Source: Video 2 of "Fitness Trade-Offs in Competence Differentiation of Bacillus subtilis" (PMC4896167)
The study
In the stationary phase, some B. subtilis cells switch for a time into the state of competence for DNA uptake (K-state). The authors compare cells in and out of this state, with and without a short exposure to antibiotics.

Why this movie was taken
To follow single cells around a transient exposure to erythromycin, a translation inhibitor. Strain BD2711 carries a PcomK-gfp reporter. Cells were grown to 2 h after entry into stationary phase, diluted, and held under a gel pad in a flow chamber at the microscope. Fresh medium with 8 µg/ml erythromycin was flushed through for 1 h, then medium without antibiotic. Single panel: DIC (grey) merged with GFP fluorescence (orange), which marks K-state cells; the GFP is stable, so it can outlast the state. Images were taken every 10 min; there is no printed clock or scale bar, and whether the first frame falls during or after the drug is not stated.

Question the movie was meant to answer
What do individual orange and grey cells do over time around the exposure, and do the two groups differ?

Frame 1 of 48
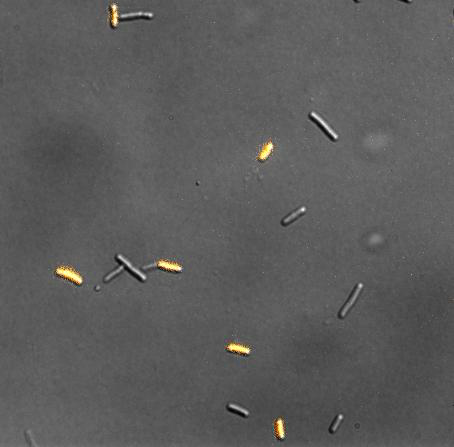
This is a clonal B. subtilis population that has split into two physiological states. In stationary phase, quorum-sensing signals stabilise ComK, which activates its own promoter. From other work, this positive feedback is bistable, so noise tips only a minority of cells past the threshold. Those cells build the DNA-uptake machinery and stop dividing and elongating until the MecA/ClpCP protease clears ComK. Here six rods carry strong PcomK-gfp signal while about nine others in view show none, with no obvious intermediates, as expected of an all-or-none switch. Because GFP is stable, the signal says a cell has entered the K-state, not that ComK is still active.

Erythromycin binds the 50S ribosomal subunit and blocks the exit tunnel for nascent protein, so growth should stall while it is present and may resume as it washes out. In other work without drug, non-competent cells restart quickly in fresh medium, while competent cells stay growth-limited for more than 90 minutes (PMC4474612). The experiment asks whether erythromycin changes that order, and how each type stops, survives and restarts.

For now most cells of both types are rod-shaped, single or in small groups, with no microcolonies, so little growth has occurred since plating. One K-state cell in the crossed cluster touches a faint, depleted-looking remnant, so some damage precedes the movie. GFP-positive and GFP-negative cells share the same medium. One frame cannot separate drug arrest from stationary-phase lag, nor show which cells are viable.

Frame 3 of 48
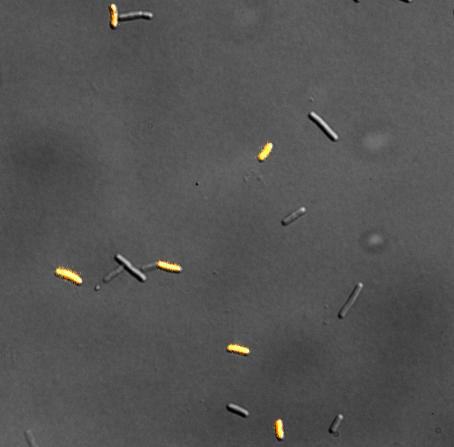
Neither cell type has resumed growth: over 20 minutes no rod measurably elongates or divides, although B. subtilis growing fast in rich medium could nearly double in that time. Blocked ribosomes would explain this, but so would stationary-phase lag, and K-state cells would be arrested anyway. The same six cells carry PcomK-gfp and no neighbour has switched on. Since erythromycin would also block synthesis of new GFP, and existing GFP is stable, this constancy says little about ComK activity.

One GFP-negative rod is probably changing without growing. In the crossed cluster, the short rod projecting from beneath the dense one loses roughly a quarter of its DIC contrast relative to a similarly angled rod by the next image, and stays pale. DIC contrast partly follows cytoplasmic density, so this cell may be leaking contents through a damaged envelope. The short mid-field rod and the longer one to its lower right also look paler, but both lie along the direction in which DIC gives least contrast, where a small focus change alone dims a rod; they need not be damaged.

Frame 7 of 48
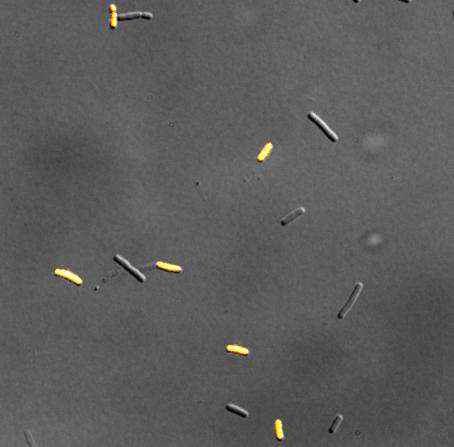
Neither growth nor further clear cell failure is visible about an hour into the movie. The depleted GFP-negative rod in the crossed cluster stays pale, and its outline alternates between a continuous wall (frame 5) and a row of granules (frames 6 and 7) with small focus changes. Its contrast relative to a similarly angled rod has not fallen further, so the envelope is probably persisting around reduced contents rather than breaking down. The GFP-negative rod lying across it stays dense and smooth. The faint remnant touching the K-state cell also persists as a trace. The images cannot say whether erythromycin or stationary-phase stress started the loss. The pale rods in mid-field and to its lower right keep their outlines, and the mid-field rod keeps most of its contrast.

All six K-state cells remain intact and bright, without clear elongation, and the other GFP-negative rods have not regrown. The gaps in both cells of the touching pair were already faintly visible at the start, so they mark septa formed earlier, not new division. So far the groups differ at most in one depleted GFP-negative cell, not in growth.

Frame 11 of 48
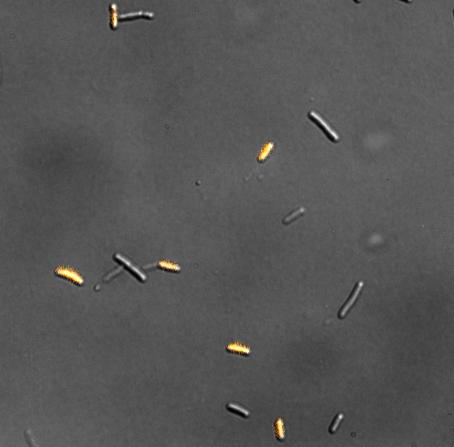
Cells of both types are now losing contents, while none has begun to grow. Between 60 and 80 minutes the short mid-field GFP-negative rod drops to little more than half its former DIC contrast relative to a similarly angled neighbour, and stays there whatever the focus. It has not turned or moved, so this abrupt, lasting change fits leakage of cytoplasm through a damaged membrane, with the wall still holding the rod's outline. The longer pale rod to its lower right keeps its density, and the depleted rod in the crossed cluster persists unchanged.

The K-state cell in the crossed cluster also starts to fail. Its PcomK-gfp signal falls by about a third between 80 and 100 minutes, while the upper-middle, left and lower-middle K-state cells keep theirs. Stable GFP in a non-growing cell should not be diluted, so early leakage is likely. The touching-pair and lower-edge cells also dim, but only in the last image, which may be focus.

No dense GFP-negative rod or K-state cell has clearly elongated or divided by 100 minutes. If the movie began with the drug, the one-hour flush would now be over, and the continued pause could reflect slow recovery of ribosomes or stationary-phase lag.

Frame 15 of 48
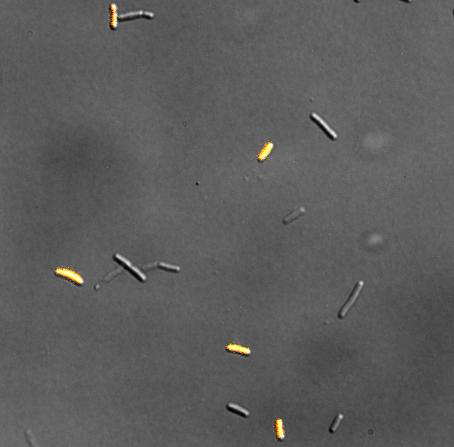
One of the six K-state cells has probably lost its membrane barrier. The one in the crossed cluster, beside the faint remnant, had already dimmed by about a third over the previous 20 minutes and now loses all visible PcomK-gfp signal by the next image after frame 11, while the other five are bright. Shutting off ComK could not do this: stable GFP would persist in a non-growing cell. Leakage of soluble GFP through a permeabilised membrane fits better, gradual at first and then complete, with the wall still holding the rod's shape. The rod remains visible and fairly dense in DIC, so large structures may be retained; the final step may look sharper than it is because weak signal drops below the display threshold. Failure is therefore not confined to GFP-negative cells: this loss comes only about half an hour after the mid-field GFP-negative rod lost density, though a shared cause is not shown.

The touching-pair and lower-edge K-state cells recover their signal by the next image, so their brief dimming was a focus or excitation effect. Neither group has clearly grown by 140 minutes, so recovery from arrest is still not evident.

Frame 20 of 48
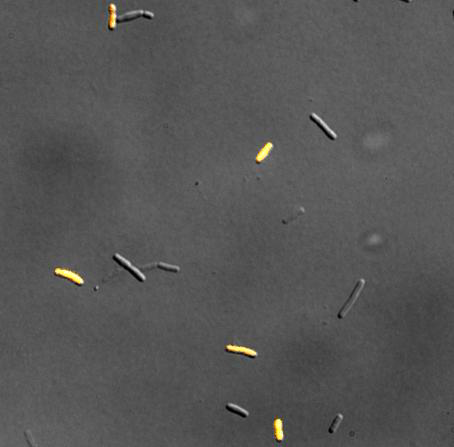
The first cell to resume growth is a K-state cell. The one in the lower middle of the field keeps its length until frame 17, then lengthens by about a quarter within 30 minutes, so its wall synthesis and probably translation are running again. That requires any erythromycin to have largely left its ribosomes. Two more K-state cells are starting just behind it: the upper-middle one lengthens by roughly a tenth and the lower-edge one slightly less, with a waist. In other work, elongation in cells escaping competence is held back by ComGA (PMC4474612), so these cells have probably lost that brake, although their GFP cannot show whether ComK itself is gone.

The dense GFP-negative rods keep their length. Without drug, non-competent cells usually restart well before competent ones, so K-state cells moving first is the reverse of the usual order; a longer lag or more damage in the GFP-negative cells could explain it, and the numbers are small. The short mid-field rod remains pale but shows no further loss; its outline fades and returns with focus.

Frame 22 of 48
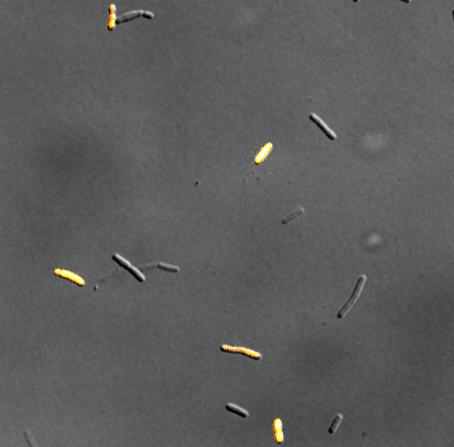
Growth is now spreading among both cell types, and some K-state cells are making new GFP as they grow. The restarted lower-middle cell keeps elongating, by roughly 20–30% in 20 minutes, with no visible septum. Its PcomK-gfp signal turns grainy as growth dilutes it. The upper-middle and lower-edge K-state cells each lengthen by about a tenth, yet brighten by roughly a fifth to a third, while the touching-pair and left cells do not. Growth alone would dilute stable GFP, so these two must be adding it: their ribosomes work again and PcomK transcripts are still being translated. They are therefore probably elongating before ComK activity has ended, which fits recovery of translation, rather than ComK clearance, as the step that released them.

A GFP-negative cell joins at about the same time: the long rod to the right lengthens by about a tenth and bends, perhaps because the gel resists its extension. Regrowth is therefore not exclusive to K-state cells. The left K-state cell lengthens slightly, while the dense GFP-negative rods and the touching-pair K-state cell stay arrested.

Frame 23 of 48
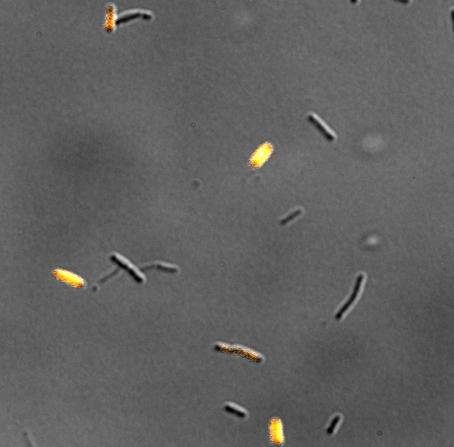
The restarted lower-middle K-state cell is still elongating. It gains roughly a tenth to a fifth in length in 10 minutes, even after allowing for the defocus that enlarges every outline in this image. Its translation and wall synthesis have therefore probably kept running, still without a visible septum. The upper-middle, lower-edge and left K-state cells and the long GFP-negative rod had begun to lengthen too, but their gain in 10 minutes cannot be separated from the blur. The touching-pair K-state cell and the other GFP-negative rods show no convincing growth.

PcomK-gfp signal falls sharply in the restarted cell while the upper-middle, left and lower-edge cells stay bright in the same image, which fits dilution of stable GFP toward the display cutoff. The K-state cell in the touching pair also turns grainy without growth, however, so graininess alone does not show dilution; elongation is the better sign of recovery.

The short mid-field cell looks darker, and the crossed cluster's thin remnant looks continuous again. Both changes come with the focus shift and do not show recovery. They do suggest that much of each cell's wall persists.

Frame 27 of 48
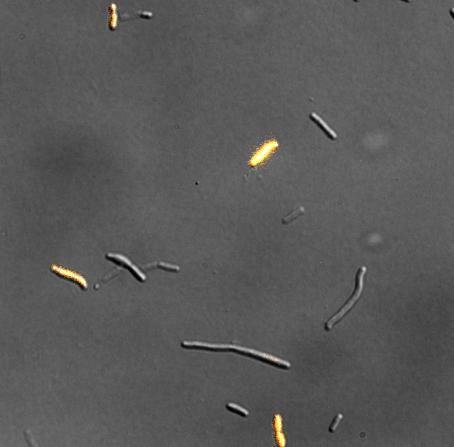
The population is now leaving arrest, with K-state cells prominent among those restarting. The first to restart doubles in length within 40 minutes, with no clear septum, and its PcomK-gfp signal shrinks to traces in one half as growth dilutes it, probably to near the display cutoff. The upper-middle K-state cell behaves differently: it lengthens by roughly a quarter to 30% in 30 minutes between similarly focused images while its displayed signal rises by about half, more than growth would dilute it. It is still making GFP, so PcomK-driven expression, and probably ComK, remain active while it elongates. The left and lower-edge K-state cells grow with nearly constant total signal, as expected if synthesis has largely stopped; the lower-edge one has a deeper waist, possibly a forming division site. The K-state cell in the touching pair stays arrested.

Among GFP-negative cells, the long rod extends by over a third, and the dense rod in the crossed cluster bends and lengthens slightly, perhaps starting growth. The isolated dense rods remain static.

Beside the arrested K-state cell, half of its GFP-negative neighbour loses density within one 10-minute step and stays collapsed, while its distal half remains dense. This suggests lysis of one sister compartment behind a completed septum; contact alone does not implicate the K-state cell.

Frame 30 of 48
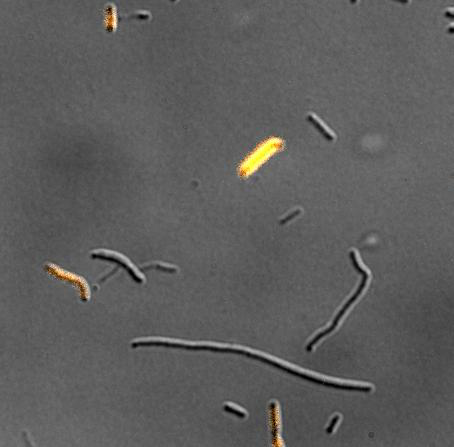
The first K-state cell to restart is now in rapid exponential growth: it lengthens by about 30% in each 10-minute step, more than doubling in 30 minutes. So steady a rate needs abundant working ribosomes, so little erythromycin effect probably remains in this cell. Its last PcomK-gfp traces disappear as growth dilutes the stable GFP, so it could now be mistaken for a cell that never entered the K-state. It still shows no septum, even in the sharply focused image at 280 minutes, when it is several times its starting length. In other work, ComGA and Maf block division in competent cells (PMC4474612) and could delay it here, but the long GFP-negative rod also extends by about 60–70% without a visible septum, and DIC can miss septa.

The upper-middle K-state cell lengthens by about a quarter over the first 20 minutes and its signal rises in step, so GFP synthesis still keeps pace with its growth. The left and lower-edge cells lengthen too, and the GFP-negative rod in the crossed cluster is now clearly growing. The bent, kinked cells probably reflect gel resistance. The K-state cell in the touching pair and the isolated dense rods remain static; that K-state cell dims in the defocused last image without growing, which warns against reading dimming elsewhere in it as dilution.

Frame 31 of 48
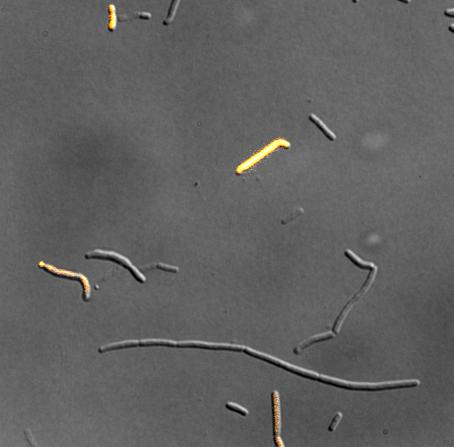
The first K-state cell to restart has now divided as well as elongated. It is a chain crossed by several narrow gaps, probably septa, and has lengthened by roughly another 30%. The previous image was too defocused to show gaps, but a sharp image 10 minutes before that showed none, so most of these joints became visible within about 20 minutes. The cell therefore probably grew several-fold as a filament and then divided at many sites in a burst, which fits a lag between recovery of wall growth and recovery of division; septa too thin for DIC could have begun earlier. The compartments differ in length, and the sisters stay joined because the wall between them has not been cleaved.

The long GFP-negative rod extends by about a fifth and folds more sharply at two points, which may be septa acting as hinges, so a late burst of septation need not be specific to the K-state. Three K-state cells also lengthen: the left one has lost visible PcomK-gfp signal at one tip and the lower-edge one has turned grainy, both probably by dilution, while the upper-middle one is still bright. A GFP-negative rod pushes in from the upper edge, probably by growth, but its history is unknown. The touching-pair K-state cell and isolated dense rods remain arrested.

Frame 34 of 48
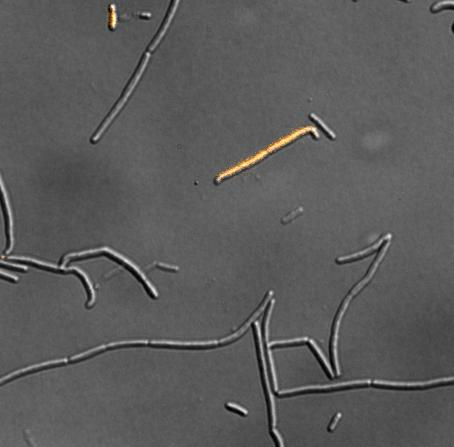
Both populations are now in sustained outgrowth, and growth is erasing the record of who was in the K-state. The upper-middle K-state cell nearly doubles in length in 30 minutes while its PcomK-gfp signal falls from uniformly bright to grainy, so new GFP synthesis has probably stopped there and dilution has taken over. The left and lower-edge K-state cells also lengthen and lose nearly all visible signal, apart from a persistent spot at the left cell's old tip, perhaps GFP held in a slow-growing pole or compartment. The touching-pair K-state cell has not grown and keeps its GFP, despite flicker, which supports dilution over degradation or bleaching.

The GFP-negative rod in the crossed cluster roughly doubles too, so rapid regrowth is not specific to K-state history. Short isolated GFP-negative rods stay arrested, whether dormant or dead.

The first restarted K-state chain buckles into a sharp fold where the lower-edge cell and the long GFP-negative rod meet it, and its septa act as hinges as sisters keep elongating against gel and neighbours. By the last image the two arms of that fold end in separate, offset poles, so this joint has probably begun to part: daughter-cell separation is starting.

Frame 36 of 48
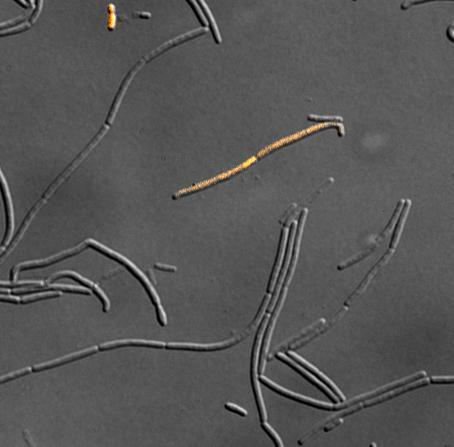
The upper-middle K-state cell is now growing at full pace, lengthening by about 60% in 20 minutes. Its PcomK-gfp signal thins along most of its length, but one short central segment stays bright with sharp borders. Completed septa probably enclose a compartment that has grown less and so diluted its GFP less. The non-growing K-state cell of the touching pair also stays bright, again favouring dilution by growth.

Daughter cells of the first restarted K-state chain are separating. Its folded arms end in free poles that slide further past each other, and a second joint that was straight and intact 10 minutes earlier parts, leaving two free poles that overlap more in the next image. Autolysins have probably cut these septa, with elongation against neighbours pulling or pushing the ends apart. Most other sisters stay linked, swing at their septa and fold into side-by-side bundles, shoving arrested rods aside without those rods growing.

Several fast-growing chains contain pale compartments, but these share one orientation, and a short arrested rod that was crisp looks paler as a chain rotates it. This looks largely like DIC's directional contrast, not lysis. The similarly angled mid-field ghost is different, because it became pale without turning.

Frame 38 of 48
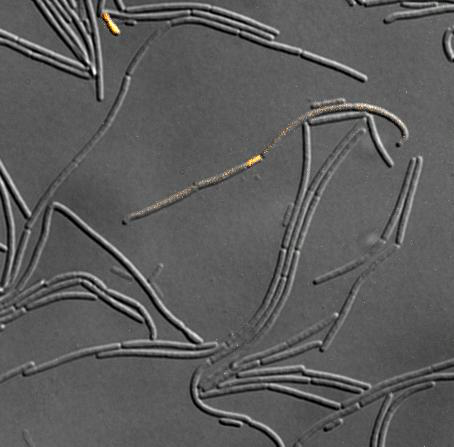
One former K-state cell has produced descendants with different fates: most of the upper-middle chain grows fast, but its bright central compartment is nearly arrested. The chain lengthens by about two-thirds in 20 minutes, and its PcomK-gfp signal falls to sparse grains; the central compartment barely lengthens and stays bright. With flanks and centre imaged together, this is good evidence that growth dilutes stable GFP. Persistent ComK could be holding that compartment, but damage or dormancy is equally possible, and its retained GFP cannot distinguish them.

The touching-pair K-state cell also stays bright and ungrown while chains push and turn it, so the arrest is not relieved by fresh medium alone. Several short GFP-negative rods, and the former K-state cell that leaked its GFP, are likewise displaced without lengthening; the leaked cell looks pale once turned.

Sister cells of the first restarted chain keep separating: two more joints on its left side part and their free poles slide past each other. The central bundle now presses on the upper-middle K-state chain and bends it, folding at its own septa. A short pale rod beside the bundle, probably the mid-field ghost, stays paler than dense cells now nearly parallel to it, so orientation alone does not explain it; depleted contents are likely.

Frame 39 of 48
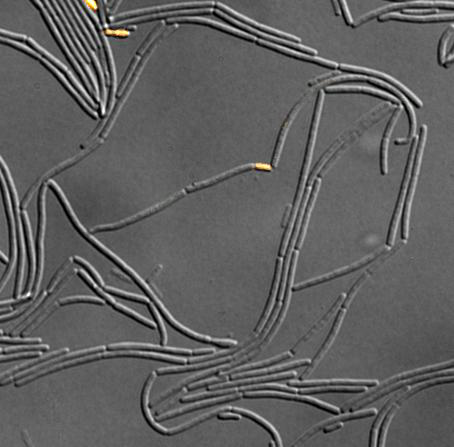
The upper-middle K-state lineage keeps growing exponentially on both sides of its arrested compartment. Each flank gains roughly 30% in 10 minutes, a doubling time near 25 minutes, while the bright segment between them keeps its length and PcomK-gfp signal. The flanks' signal falls from grains to almost nothing, more than 30% dilution would suggest, so it has probably dropped below a display cutoff; growth is still the best cause, with the arrested segment as internal control.

One flank now swings sharply at that segment's septum, and in the left cluster smooth arches snap into angles at several septa. These sisters still meet end to end, so elongation stress probably releases abruptly at joints that bend before they part. Their newly pale compartments share one diagonal, which supports DIC orientation over lysis.

The touching-pair K-state cell is rotated without growing or losing GFP. A second bright cell enters at the upper edge, probably carried in by moving chains rather than newly switched on. The mid-field ghosts still do not regrow.

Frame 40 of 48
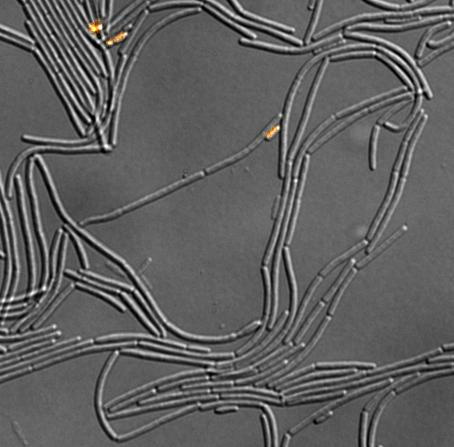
The upper-middle K-state lineage has now broken apart at the arrested compartment. One flank, which met this compartment end to end, has slid past it with a free pole, while the compartment lies folded against the tip of the other flank. Their shared septal wall has therefore parted, probably because autolysins had partly split it and pressure from growing chains did the rest, as at joints of the first restarted chain about an hour earlier. The remaining flank lengthens by nearly 30% again, while the compartment keeps its length and PcomK-gfp signal, so losing its growing sister does not visibly release its arrest. The three bright cells turn grainy together, which points to focus or excitation rather than GFP loss.

The grainy, pale compartments in the right-hand arch look dense again after swinging to a shallower angle, further evidence for DIC orientation over lysis. Chains on the left snap into a near right angle. The pale mid-field rods and short GFP-negative rods are displaced without regrowing.

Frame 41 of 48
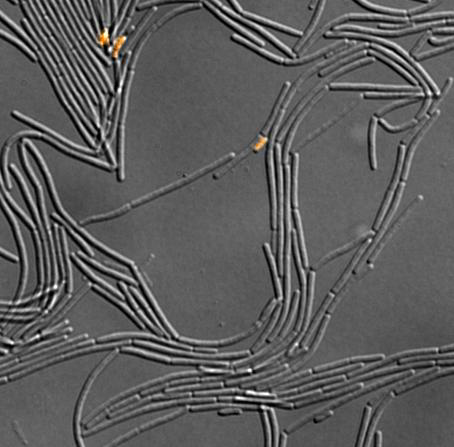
A flank of the upper-middle K-state lineage has now separated at a septum away from the arrested compartment. Last frame it was one chain; now its halves end in new free poles that overlap and slide past each other. The long half has lengthened by roughly a quarter in 10 minutes, so growth has not paused there. The chain was confined between two dense bundles, so continued elongation probably loaded a joint already partly cut by autolysins. The earlier break beside the arrested compartment therefore needs no special weakness there. That compartment keeps its length and PcomK-gfp signal, and all three bright cells look less grainy again, supporting focus or excitation flicker rather than GFP loss.

Elsewhere, chains in the left cluster fold into a tight V and kink sharply at septa, while the right-hand arch opens into separated rods. One rod there is very faint and grainy, but it lies on DIC's low-contrast diagonal, so lysis is unproven. The short GFP-negative rods still do not grow.

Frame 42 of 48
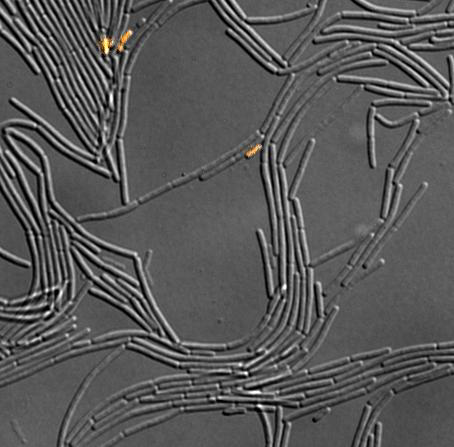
The broken upper-middle K-state lineage is now relieving growth pressure by sliding. Its long half gains roughly 20% in 10 minutes, and its free pole has driven past its former sister and the arrested compartment to reach the central bundle. The overlap more than doubles without buckling, as expected once the septal joint no longer carries load. The short half still adjoining the arrested compartment shows no clear lengthening. The compartment is turned and displaced but keeps its length and PcomK-gfp signal, so losing its attachment to the long half has not released its arrest.

The right-hand arch also opens further: its end-to-end rods now lie staggered with free poles. Autolysins have probably weakened their septa, with growth forces finishing the separation. A pale, grainy rod there lengthens by about a fifth and looks denser at nearly the same angle, so it is alive and orientation alone cannot explain its paleness; focus may contribute. The other two bright cells remain ungrown.

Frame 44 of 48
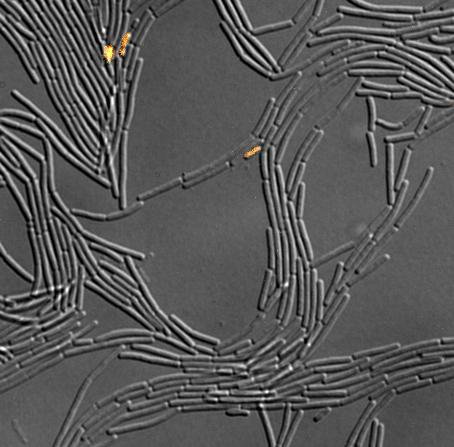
Daughter-cell separation is now widespread, and growth is beginning to slow: long chains are breaking into staggered single rods. In the upper-middle K-state lineage, the long half first offsets slightly at a nearly straight joint, then its two poles slip past each other, perhaps nudged by a rod growing into its side. In the left cluster, a sharply folded chain holds for 10 minutes and then parts at the corner. Outer cells of the upper fan and the central bundle also gain free poles. Because mildly bent joints fail as well as folded ones, autolysins have probably cut many septa, with growth pressure only finishing the job. In other work, σD raises autolysin levels and switches chains to single cells, but nothing here reports σD.

A two-rod chain with open space around it on the right gains about 13% in the first 10 minutes but only about 4% in the next, an early sign that elongation is falling off even without crowding. The short half withdraws from the arrested compartment, opening a gap, with no measurable lengthening. Now free of both former sisters, the compartment still keeps its length and PcomK-gfp signal, so attachment does not maintain its arrest. The two upper bright cells also remain ungrown.

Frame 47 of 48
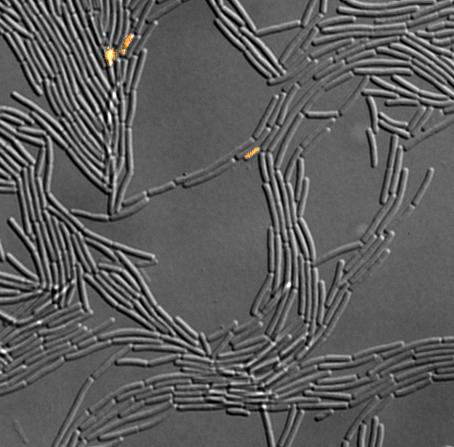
Elongation has now nearly stopped in some cells while cell separation continues, as if the population were approaching transition phase. Rods in the upper-middle K-state lineage that can be followed lengthen by only about 10–20% over 30 minutes, compared with 20–30% per 10 minutes earlier. The two-rod chain with open space around it on the right gains only 1–2%, so crowding alone is a poor explanation; local depletion of nutrients or oxygen by the dense population is more likely, though unmeasured.

Septation and wall cleavage keep running: one rod of the K-state lineage now shows as two, an isolated rod on the right splits with little net growth, and left-cluster chains gain free poles. The daughters are therefore shorter.

The three bright cells keep their size and PcomK-gfp signal. A pale, empty-looking outline beside an advancing left-cluster rod is probably a dead cell's persistent wall, perhaps that of the K-state cell that leaked its GFP, which was pushed to this place without ever growing.

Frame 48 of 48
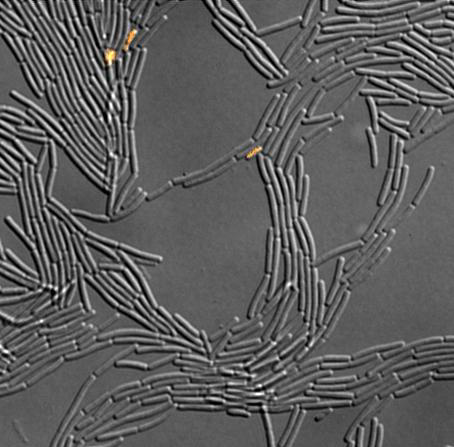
Growth stays slow in the last 10 minutes while daughter cells keep separating. The two-rod chain with open space on the right barely lengthens, supporting the slowdown. In the left cluster, the outermost rod's tip advances past its neighbour's, but the rod itself gains only a few percent, so pushing from cells behind explains most of this. At the upper fan's tip, one rod swings off the connecting chain and gains a free pole, probably at a joint already weakened by autolysins.

The three bright cells keep their length and PcomK-gfp signal, apart from flicker, so their arrest persists to the end.

Overall, four of the six original K-state cells regrew, one apparently leaked its GFP and one stayed arrested, whereas only two GFP-negative cells clearly regrew among about nine. That fits better recovery of K-state cells, but the numbers are small, and without a drug-free control the difference cannot be credited to erythromycin tolerance.

